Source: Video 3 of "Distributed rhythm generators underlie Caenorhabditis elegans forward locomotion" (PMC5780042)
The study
The authors use targeted light, cell ablation and nerve cord lesions in swimming C. elegans to ask where in the motor circuit the rhythm of forward bending is generated, and whether there is one generator or several.

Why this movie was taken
It shows two further manipulations, in two parts introduced by text. Part 1: strain YX127, whose cholinergic neurons carry both NpHR (inhibitory opsin) and ChR2 (excitatory opsin); A-type motor neurons were ablated at the L2 stage with miniSOG. Amber light over the whole worm (from about frame 150) is meant to inhibit the cholinergic neurons; blue light on a small tail region (from about frame 240) is meant to activate a few B and AS motor neurons. Part 2: unmanipulated adults (N2) passing from low-viscosity buffer into islands of very viscous HPMC. Dark-field imaging; worms appear bright. In the matching figure a green triangle marks the head and a blue band the blue-lit region; the green line in part 2 is probably the tracked centreline. Part 2 carries a clock in seconds. Scale not given.

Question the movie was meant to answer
How do the head and tail each bend under these two manipulations?

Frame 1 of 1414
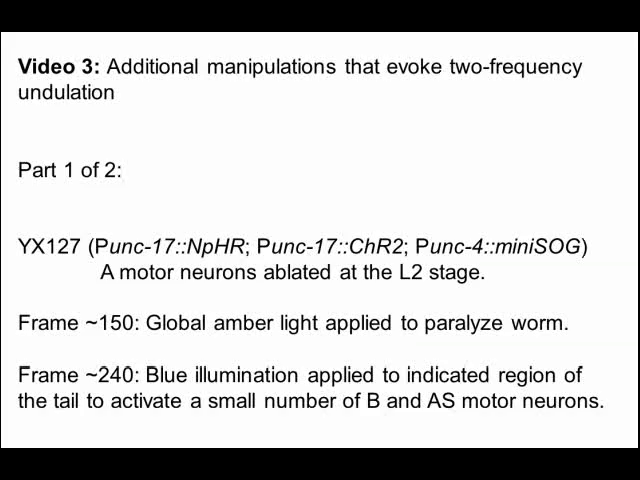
The C. elegans forward circuit turns neural drive into alternating dorsal and ventral bends that travel from head to tail. In the ventral cord, cholinergic B and AS motor neurons excite body-wall muscle on one side, while GABAergic D neurons relax the opposite side. AVB interneurons promote forward movement through gap junctions with B neurons, and earlier work indicates that B neurons also sense the bend just ahead of them and pass it backward. Head motor neurons drive head bending. A single head rhythm could therefore pace the whole body, or the cord could hold generators of its own.

Part 1 tests this by removing A-type neurons, which mainly serve backward movement, using miniSOG's light-driven oxidative damage. In the remaining cholinergic neurons, amber light makes NpHR pump chloride inward and silence them, and blue light opens ChR2 to depolarize those in the tail. If the tail then bends at its own pace while the head stays slow or still, head rhythm alone cannot explain it.

No worm is visible yet: this frame is a text card giving strain, ablation and light schedule. Its "two-frequency undulation" is the authors' conclusion, still to be checked against the head and tail; the animal's starting state is unknown.

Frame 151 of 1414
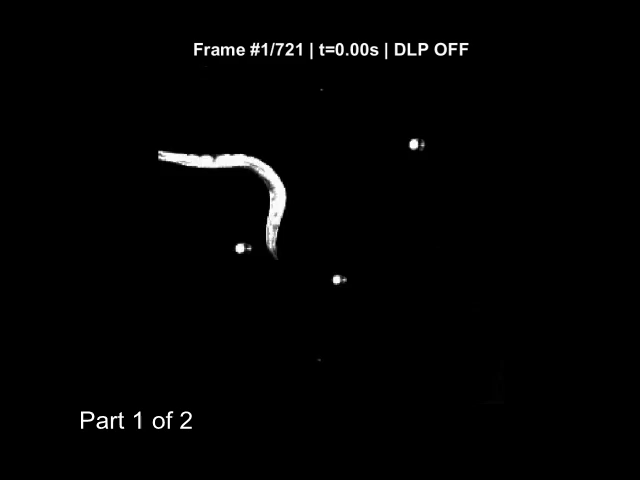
The worm now appears at the start of its recording, with its remaining motor circuit probably still free to drive undulation. The midbody makes one strong bend of roughly a right angle, with a weaker opposite curve toward the finely tapered free end, probably the head. The blunt far end is the rear, cut off where the body leaves the field, so I would not read tail bending from it yet.

In such a bend, B and AS neurons probably excite muscle on the concave side, while D neurons relax the convex side. The posture fits a travelling wave despite the loss of A neurons, but a single still cannot show its direction or frequency, or rule out a held bend.

The recording's own counter reads frame 1 of 721, 0.00 s, with the DLP projector off. The amber onset at "frame ~150" therefore probably follows that counter, making this the pre-inhibition baseline.

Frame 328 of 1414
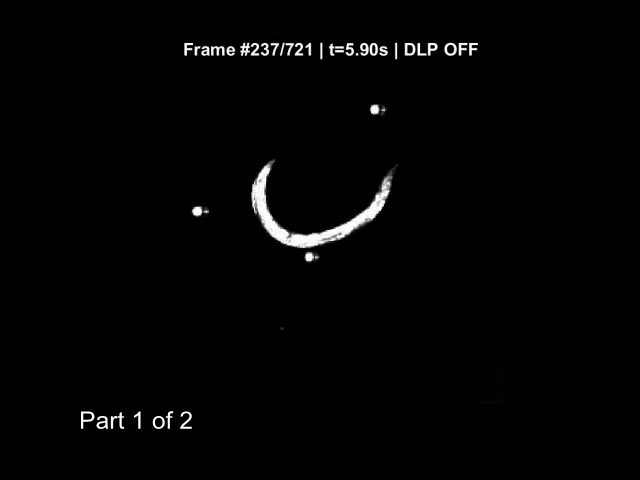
The worm first swims forward, then stalls in a deep curl, as expected if amber-driven NpHR is silencing the cholinergic cord neurons. For about 3 s the head bends at roughly 1.1 Hz and each bend travels to the tail, the pattern B neurons normally support, and the animal advances past nearby beads. From about 3.6 s, close to the planned amber onset, the midbody fails to reverse and the rear stays curled to one side. The tail angle then barely changes to 5.9 s and advance almost stops.

The head does not stop. It bends one way near 4.1 s, the opposite way near 5.1 s and back near 5.8 s, a cycle of about 1.7 s, nearly twice as long as before. Each bend fades in midbody instead of reaching the tail, so head rhythm persists while its backward relay fails.

A voluntary pause is less likely with the head still cycling and the tail fixed. Amber itself is not visible; "DLP OFF" probably reports only the blue light.

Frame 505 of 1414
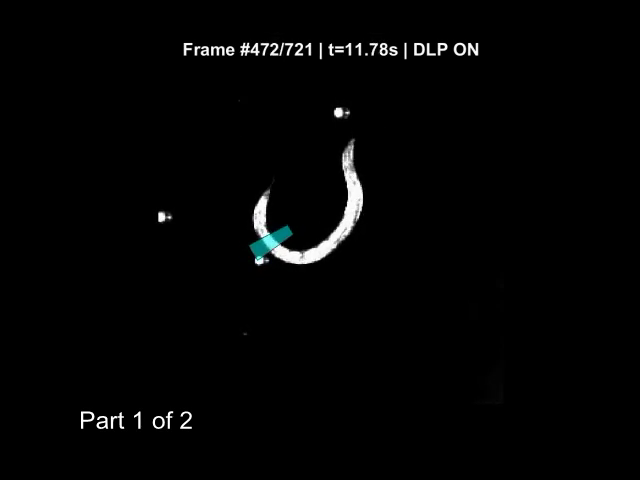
The lit tail begins to beat faster than the head, probably because ChR2 current lets a few B and AS neurons overcome NpHR inhibition. Blue light comes on at about 6.1 s over a band three-quarters to four-fifths of the way back from the head. The previously fixed tail uncurls within about 0.1 s, then uncurls and recurls again at about 6.7, 7.2, 8.8, 9.3, 10.0, 10.6 and 11.1 s. Most intervals are 0.5 to 0.7 s. The head meanwhile reaches the same side only at 6.6, 8.3, 9.8 and 10.9 s, so the tail beats about twice per head cycle.

Most tail beats are partial, around the old curl. At 9.3 s the tail bends fully to the opposite side while the midbody stays bent the original way, so that beat is not simply a head wave arriving. The 8.8 s uncurl is less independent, because an unusually strong head bend straightens the midbody just before it.

The first uncurl may be a direct response to light onset, but steady light cannot set later beats. Local posterior circuits probably time them, though weak head input could still lock them near two to one.

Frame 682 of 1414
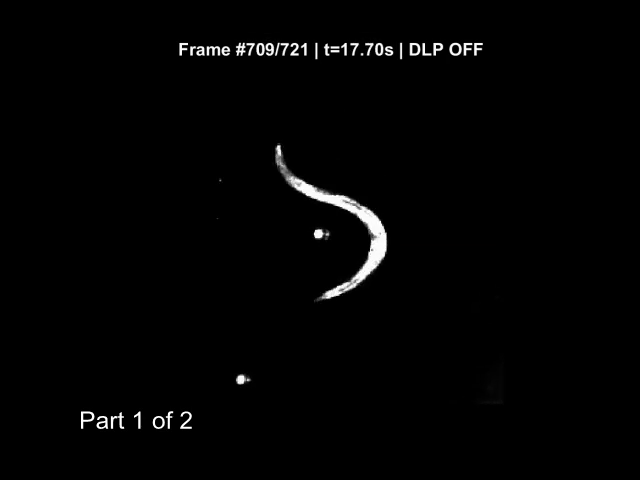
Head-to-tail propagation returns after blue light ends, so the silenced cord neurons have probably recovered from NpHR inhibition. Until blue goes off at about 14.0 s the head keeps cycling, roughly every 1.3 s, and its bends still fade in midbody. The lit tail now stays tightly curled with only small flexions, such as a slight uncurl at 13.0 s, so the fast tail beating seen earlier has largely faded although the light is still on. Strong sustained posterior drive or stronger inhibition could hold it there; the movie does not say which.

The tail opens partway at 14.0 s and recurls. From about 15.3 s a head bend passes right through the midbody, and the tail swings to the opposite side at 15.7 s. It does so again near 16.5 and 17.5 s, close to one cycle per head cycle at about 1.2 Hz, and the worm moves off past the beads.

Amber light probably stopped too, since losing blue alone should leave the cord silenced; fading NpHR current is another possibility. The stall was reversible, and forward waves can travel without A neurons.

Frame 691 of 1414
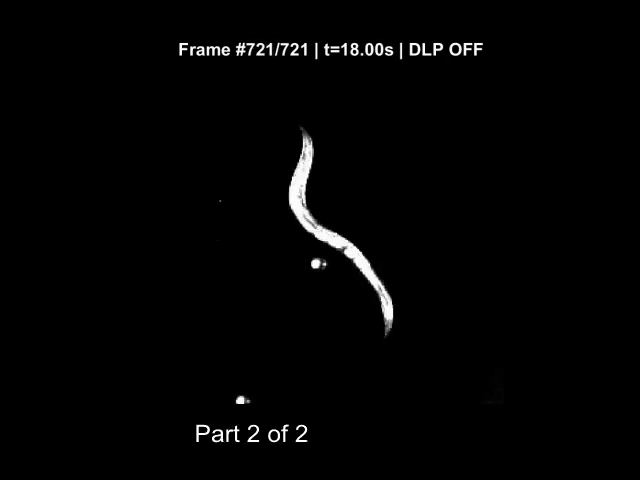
The worm finishes Part 1 swimming forward, with the cord relaying bends smoothly backward again. Within 0.3 s, the bend just behind the head travels about a quarter of the body length toward midbody. The opposite bend ahead of it moves out of midbody almost to the tail tip, so the tail swings from curled to nearly straight. By 18.0 s the head tip has begun to flex the other way, starting the next half-cycle, and the animal advances past the bead.

This strengthens the case for recovery: B and AS neurons have probably escaped NpHR inhibition and are again exciting each segment in sequence, perhaps through B-neuron stretch sensing. Head and tail now belong to one travelling wave, unlike the earlier curled posterior that did not follow the head.

The "Part 2" caption appears early: the counter still ends the YX127 recording, so this is not yet the N2 worm in HPMC.

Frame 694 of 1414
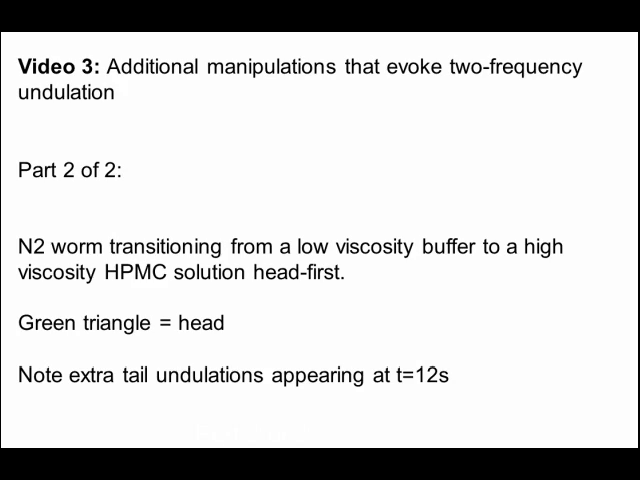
Part 2 asks the same question of an intact N2 adult, using mechanical load in place of opsins and ablation. No worm is visible yet: this text card says the animal enters viscous HPMC head-first, with extra tail undulations at 12 s, a claim still to be checked.

In other work, worms bend at roughly 2 Hz in water but several times slower in very viscous fluid, probably because drag slows each bend and proprioceptive feedback then delays the switch to the opposite side. While a worm straddles the boundary, its head meets high drag and its tail low drag. If the head alone paces the body, B neurons should pass each slow head bend backward one for one. Tail bends with no matching head bend would instead suggest that posterior circuits can cycle themselves, with every neuron class present. Passive whipping, or faster head bends finishing their passage along the body, must be excluded.

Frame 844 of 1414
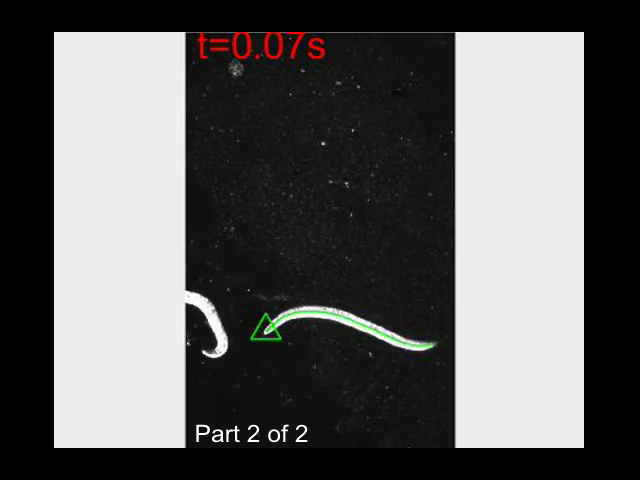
The intact N2 worm now appears at the start of its recording (clock 0.07 s), with every motor neuron class available and no opsin in play. Its body carries one broad bend behind the marked head, a nearly straight midbody, and a weaker opposite bend close to the tail tip. That is little more than half a wave along the body, which fits the long wavelength known from worms swimming in thin fluid. In more viscous media, worms pack shorter, tighter waves into the body, so this animal is probably still in buffer, although the HPMC boundary cannot be seen.

In this posture, B and AS neurons are probably exciting muscle on opposite sides at the two ends, as expected if one wave links head and tail. A single moment cannot give either end's frequency, so this is only the starting state.

A second, untracked worm lies strongly curled ahead of the head; contact with it could later disturb bending.

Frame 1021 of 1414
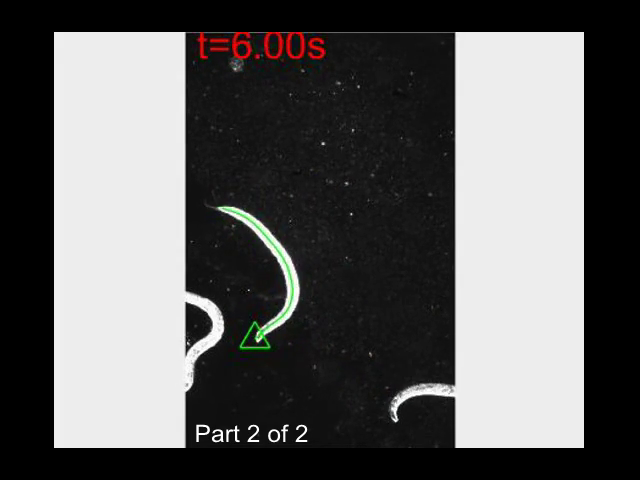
The worm keeps undulating with its head held almost in place while its posterior sweeps through wide arcs, as if the two ends already face different drag. The head tip stays within about 0.15 body length for 6 s, whereas the tail ranges over more than a body length. The head has therefore probably reached the HPMC edge with most of the body still in thin buffer, which refines my earlier reading of the animal as simply in buffer. The neighbour beyond the head supports this: it keeps a tight bend and changes slowly, as worms do in viscous fluid.

Head and tail still share one wave. The head reverses at about 1.2, 1.6, 2.3, 2.7, 3.9 and 5.1 s, and the tail reverses after each, 0.3 to 0.7 s later, fitting B neurons relaying every head bend backward. The cycle lengthens from about 1.1 s to about 2 s, so the whole body slows with the head, probably as drag on the front grows. The tail relaxes slightly near 3.8 s while the head holds its bend, but too weakly to count as an extra beat.

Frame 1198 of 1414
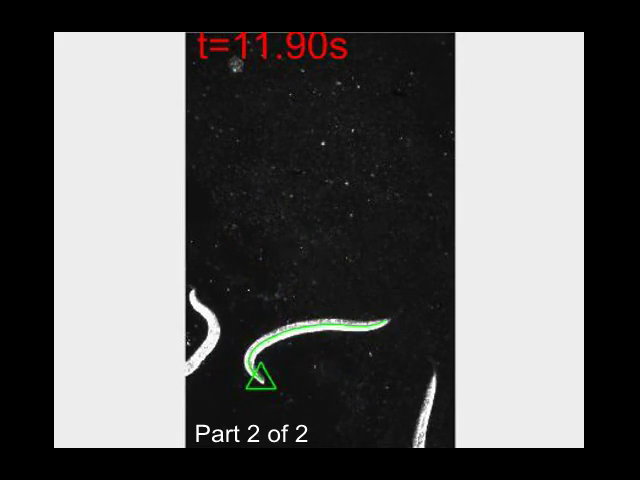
The worm pushes its head slowly into what is probably viscous HPMC while its posterior still sweeps freely. The head gains only about a quarter of a body length in 6 s, yet the tail swings over about a body length.

Until about 9 s head and tail still share one wave: twice nearly the whole body forms one arc, and a brief head reversal at 7.3 to 7.6 s is followed by a brief opening of the tail before both curl again. B neurons are therefore probably still relaying each bend. Another swimming worm meets the tail tip at 6.5 s, but the tail goes on curling with the rest of the body.

From about 8.9 s the head holds one bend for nearly 2 s and bends more tightly just behind its tip, as expected if drag now loads the front, while the rear stays straighter. The tail flexes toward the head's side at 9.6 s, straightens, then flexes that way again at 11.7 s as the slow bend arrives from the front. The first flexion follows sudden release of the whole-body arc, so it could be recoil; it is at most a weak hint of an extra tail beat.

The head takes the opposite bend from 10.8 s.

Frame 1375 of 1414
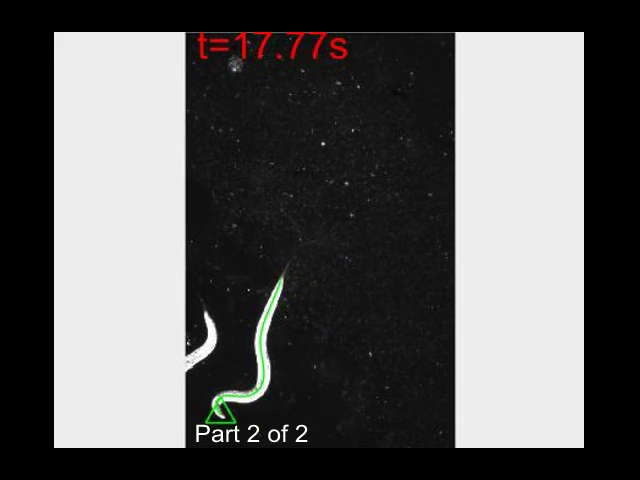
The posterior now beats several times while the head makes only one slow bend, the two-frequency pattern the card announces. The head reverses at 12.7 s, deepens the new bend and holds it until it reverses again at about 16.6 s. Meanwhile the tail curls to the same side at 12.3, 13.5, 14.7 and, more weakly, 15.8 s, opening nearly straight between curls. That is one beat every 1.2 s against a head half-cycle of about 4 s.

These beats grow strong only behind midbody and shift slightly backward, while the body just ahead of them keeps a nearly steady bend. No matching head bends feed them, so a late head wave is an unlikely source. B and AS neurons in the less-loaded posterior are probably cycling locally. Passive swinging is also unlikely, since fluid should damp it within a beat. The first opening is less secure, because another worm's tail tip touches the tail at 12.4 s; no worm is near it for the later ones.

The tail opens but never clearly bends to the other side, so it flickers around a bend set from the front. The beats shrink by 16 s. By 17.8 s shorter, tighter alternating bends fill the front half and the tail sweeps narrowly, so more of the body has probably entered HPMC.

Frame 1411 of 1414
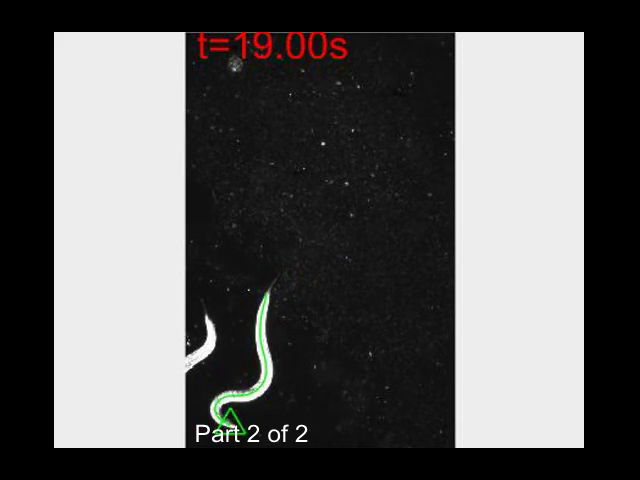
The worm now moves as one slow travelling wave, with its posterior no longer flexing ahead of the head's schedule. Over 1.2 s the head lengthens its bend as it pushes forward, while the two anterior bends stay almost fixed in the fluid and the body slides through them. Each bend therefore shifts toward the tail, and the tail draws forward by roughly a tenth of a body length with little sideways sweep.

This low-slip, crawling-like gait is known from very viscous media, so most of the body is probably now in HPMC. With head and tail under similar drag, B neurons can probably pass each slow bend back one for one. The tail curvature rises slowly and smoothly, with no extra tail cycle.

The faster tail beating therefore appeared only while the head was slowed and the body probably straddled the boundary. That fits posterior circuits that can cycle locally but are normally entrained from the front. Uniformly high drag could also simply slow a posterior rhythm below what 1.2 s can show.

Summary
In *C. elegans*, cholinergic B and AS neurons excite muscle on one side while GABAergic D neurons relax the other. B neurons are thought to relay each bend backward.

In Part 1, the A-ablated worm swam with one head-to-tail wave at about 1.1 Hz until about 3.6 s. The rear then froze in a curl, fitting NpHR silencing of the cord, while the head slowed to about 0.6 Hz and its bends faded in midbody. Blue light, on at 6.1 s, restarted the tail within about 0.1 s. It beat about twice per head cycle to 11.1 s, then stayed tightly curled with only small flexions. Blue ended at 14.0 s, and whole-body waves returned from about 15.3 s at about 1.2 Hz. Silencing was therefore reversible, and forward waves do not need A neurons.

In Part 2, the intact worm's head and tail first bent one for one, with the cycle lengthening from about 1.1 to 2 s as the head probably met HPMC. From 12.3 to 15.8 s the tail curled four times during about one slow head half-cycle. By 17.8–19.0 s it moved as one slow, short-wavelength wave.

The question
Both parts show the tail bending faster than the head. In Part 1 (about frames 334–484) the tail uncurled about eight times, mostly 0.5–0.7 s apart, while the head made about four cycles. Amber alone is the control: the tail then hardly moved for 2 s. Most beats were partial, with a clear full reversal only at 9.3 s.

In Part 2 (about frames 1211–1340) the tail curled every 1.2 s while the head held one bend for about 4 s, near the 12 s the card announces. It opened nearly straight between curls without clear reversal. Contact with another worm's tail at 12.4 s makes the first opening less secure, but not the later ones.

The movie therefore supports two-frequency undulation in one animal per condition. It does not identify the cells that generate the tail rhythm, and weak timing from the head remains possible.

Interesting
1. The stalled posterior stayed curled, and most light-driven beats were around that curl. Silencing cholinergic neurons also removes drive to D neurons, so muscle may keep its last contraction, or inhibition was incomplete. Sure of the posture, unsure of cause. Test: muscle calcium imaging during amber light, with and without D neurons.

2. The head kept a slower rhythm under amber light, although many head motor neurons are cholinergic and should carry NpHR. Head circuits may resist inhibition through weaker expression, stronger input or non-cholinergic drive. Sure of the movement. Test: quantify head NpHR, image SMD and RMD calcium, and confine amber light to the head.

3. In the intact worm, head and tail stayed locked while the cycle roughly doubled, then separated when the head slowed further from about 9–12 s. Entrainment from the front may fail only beyond a certain frequency mismatch. Moderately sure, because the boundary is invisible and this is one animal. Test: dye-mark the HPMC, grade its viscosity, and repeat with tail-first entry and in proprioception mutants.

